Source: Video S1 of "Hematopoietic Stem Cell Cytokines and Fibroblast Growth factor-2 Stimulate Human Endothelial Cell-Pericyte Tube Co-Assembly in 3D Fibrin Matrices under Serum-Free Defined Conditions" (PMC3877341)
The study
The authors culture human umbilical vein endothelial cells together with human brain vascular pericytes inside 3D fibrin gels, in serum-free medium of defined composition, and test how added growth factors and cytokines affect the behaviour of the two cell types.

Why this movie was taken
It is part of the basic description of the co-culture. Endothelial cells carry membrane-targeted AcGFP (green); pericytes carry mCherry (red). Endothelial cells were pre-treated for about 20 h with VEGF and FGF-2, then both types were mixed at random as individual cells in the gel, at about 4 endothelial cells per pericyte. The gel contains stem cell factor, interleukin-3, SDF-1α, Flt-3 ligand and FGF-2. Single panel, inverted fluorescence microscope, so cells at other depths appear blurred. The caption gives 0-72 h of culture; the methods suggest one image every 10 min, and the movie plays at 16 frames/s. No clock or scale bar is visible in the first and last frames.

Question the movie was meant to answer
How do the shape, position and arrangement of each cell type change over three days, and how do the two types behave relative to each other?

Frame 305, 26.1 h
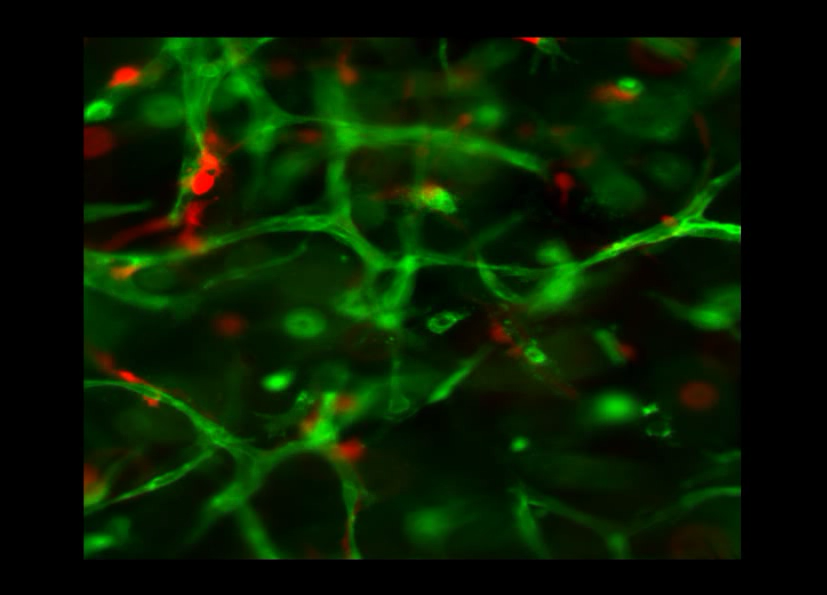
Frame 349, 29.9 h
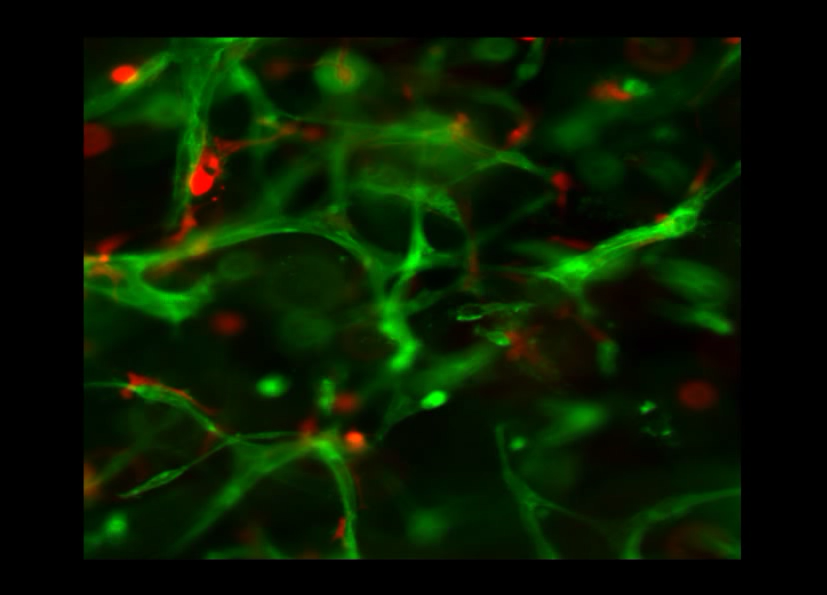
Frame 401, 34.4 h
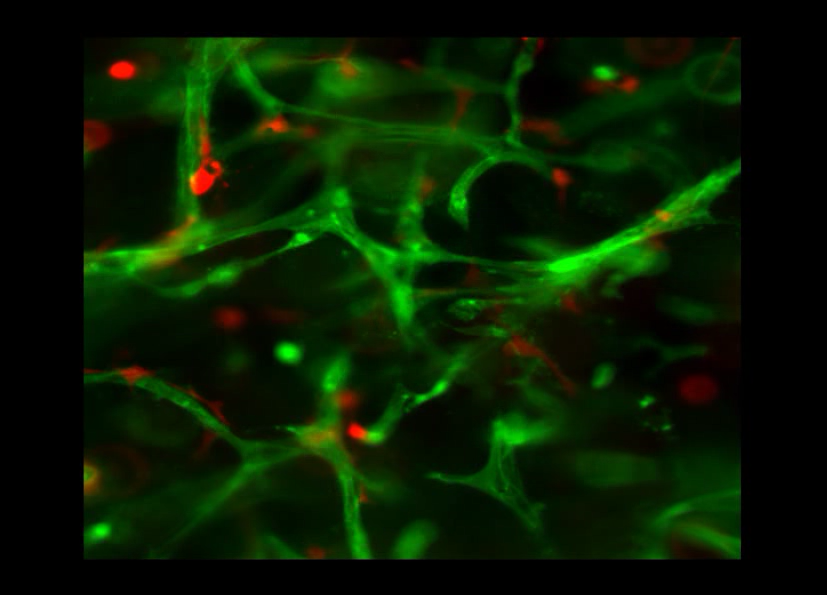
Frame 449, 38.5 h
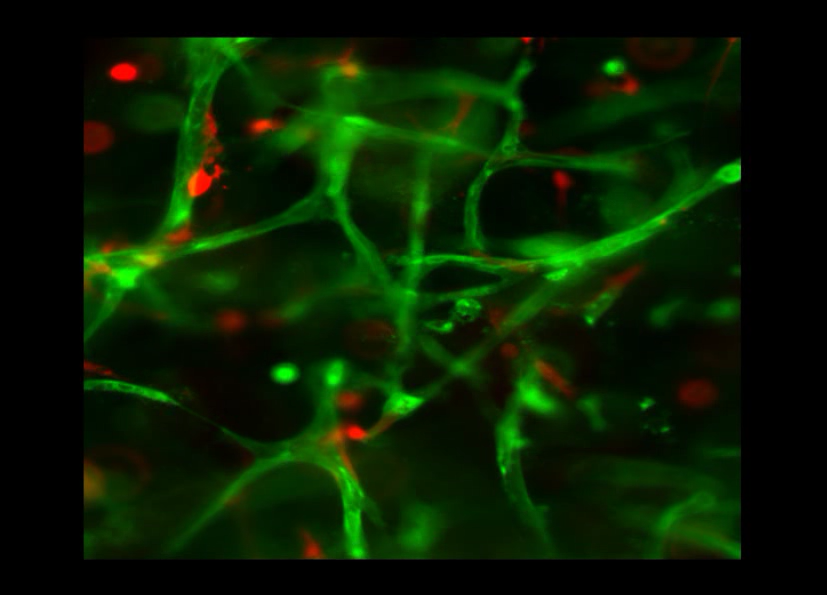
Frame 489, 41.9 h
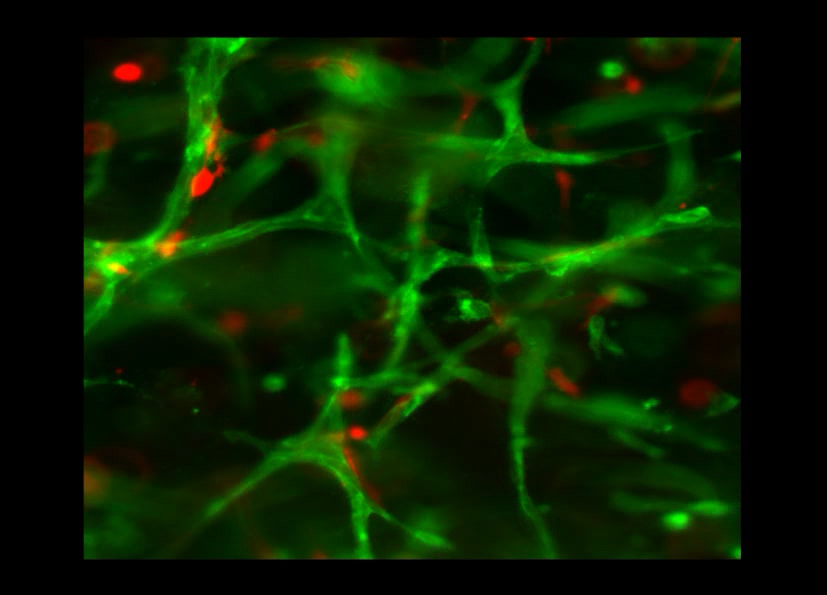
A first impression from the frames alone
Pericyte arrival repeatedly comes just before or with loss of an endothelial link. A pericyte process crosses the bridge path from about 27 h and the bridge parts by 28.5 h. A pericyte reaches across the branch beside the curved one at 45.9 h, and that branch leaves the column by 46.3 h. mCherry lies at the foot of the curved branch at 65-66 h, runs beside it at 67.9-68.4 h, and the branch is gone by 69.6 h. Pericytes are usually described as stabilising vessels, so local loosening, pulling or proteolysis by newly arriving pericytes would be unexpected. This causal reading is inference. Pericytes could instead be drawn to strained or failing branches, reuse the same tracks, or overlap only in projection. The left column carries pericytes and survives, so any effect could depend on branch width or maturity.

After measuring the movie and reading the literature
Pericyte arrival does not generally predict vessel-link loss
Three vessel links break with a support cell (pericyte) near, but only one fits 'arrival then loss' and that one is ambiguous, and in four movies vessel loss did not follow new pericyte arrival clearly more often than matched surviving vessel did.

First, what is missing: there is no pericyte-free movie, no depth information, and no automatic detector here that recovers the bridge gap or left branch, so cause is untested.

The first reader saw three endothelial links fail with pericytes close by. All 3 losses are real, and no stage jump falls at the breaks. The proposed order fares worse. At the bridge, green had fallen from 132 to 55 by 27.3 h with local red at background; red crossed at 27.7-28.0 h, before the final parting at 28.35 h. A pericyte had already lain there at 22.2-24.6 h while the bridge brightened. The later process comes down where a transverse endothelial branch had just withdrawn. At the left branch, red touches the break point at 45.0-45.7 h and the branch is parted at 46.05 h; dimming had begun about 43 h, but an earlier red visit at 42.3-43.7 h overlaps its start, so this one case could fit the causal reading. At the curved branch, red left the foot by 65.6 h, the foot brightened, and the break came at 68.7 h with the nearest red 47 px away.

Three chosen cases need a denominator. In S1, 47% of tube skeleton had red within 15 px in the preceding 1.5 h, and 72-80% in S2-S4, so coincidence is common. In a matched test, pericyte contact began within the hour before loss in 51 of 634 S1 losses (8.0%) against 6.9% at surviving tube; in S2-S4 33/672, 23/718 and 4/264 against 4.1, 3.2 and 2.0%. No confidence interval lay wholly above zero in 16 comparisons.

Some values went the other way. At the sensitive red threshold, an earlier event test had more arrivals at lost sites in S2, S3 and S4 (0.48 v 0.39, 0.50 v 0.35, 0.33 v 0.28; 15-24 events). Thin links in S3 are borderline (7.5 v 4.9%). A small S1 rise before loss did not exceed controls. Loss was less frequent near red in 4 of 4 movies, but time-shifted red gives much the same, so this is not proof of protection.

The source reports recruitment and motility, with shared tunnels and more vessel area with pericytes, and no per-link timing in the text or Figs 1-8 as read. Endothelial retraction leaving pericytes behind is established. The best reading, for these four movies only, is ordinary remodelling with coincidental or track-sharing overlap.

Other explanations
Arriving pericytes loosen, pull or cut links: for, left branch and final parting of the bridge, and the a check and S3 values named above; against, thinning first in the bridge, departure first in the curved branch, no clear onset excess in 4 of 4 movies. About 0.07.
Pericytes follow tracks of withdrawing endothelium: for, the bridge process comes down a path just vacated and red grows after the break, shared tunnels; against, no general contact rise after loss. Local account of the bridge only, 1 case, about 0.4; overlaps the best explanation.
Pericytes protect links: for, loss ratio 0.30-0.66 at 15 px in 4 of 4 movies, occupancy at lost sites 0.08-0.11 lower in 4 of 4; against, time-shifted red gives a similar ratio in 3 of 4 (S4 0.30 lies below its null range 0.31-0.54), so stable in-focus tubes may simply hold pericytes. About 0.35 as a contribution; not separable here.
Departure leads to loss: 1 of 3 cases (curved). About 0.1.
Focus or depth overlap: widefield cannot prove contact and will add false losses to the automatic counts, which dilutes any true association; the three named breaks themselves are real.

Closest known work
Nearest, opened: PMC4401640, vessel regression in mouse retina and zebrafish by stenosis, endothelial retraction and resolution, 'leaving only basement membrane and pericyte(s) behind'. Same: thinning, parting, retraction, pericyte left. Differs: in vivo with flow, no pericyte-timing count. 
PMC12321763 (opened), review of bridging pericytes: strands left by regression, possible stabilising role during pruning. Differs: brain. 
PMC11560913 and PMC9441561 (opened), same laboratory: pericyte TIMP-3 supports stability; pericytes use guidance tunnels. Differs: no per-link timing. 
PMC3795766 (abstract only): zebrafish branch detachment. 
What is left as new: only a negative timing count in this culture, not a new phenomenon.

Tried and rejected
Skeleton loss near and far from red at 8, 15, 25 px with strata and time-shift null. Matched events at two red thresholds: mixed signs, reported above. Lag profile with spike-in (forced contact in 30% of S1 events raised lag-0 contact 0.52 to 0.65). Looser loss rule with bootstrap, 183, 126, 114, 64 events. Matched new-onset test with time-block bootstrap and thin half, 634, 672, 718, 264 events: of 16 comparisons, 2 have CIs wholly below zero (S1 all, red>25, 26/634 or 4.1% v 6.4%; S4 thin, red>25), none wholly above, S3 thin touches zero. Even the loosest detector finds the curved loss, only a neighbour of the bridge at 26.3 h, and not the left branch, so the null is weak for such links. Loss events in a check are numerous (2.7-7.8% of pixels) and include movement and focus change. Green-only sheets viewed; no full blind hand log. Checks failed; a check gave no output and was redone as 16-17.

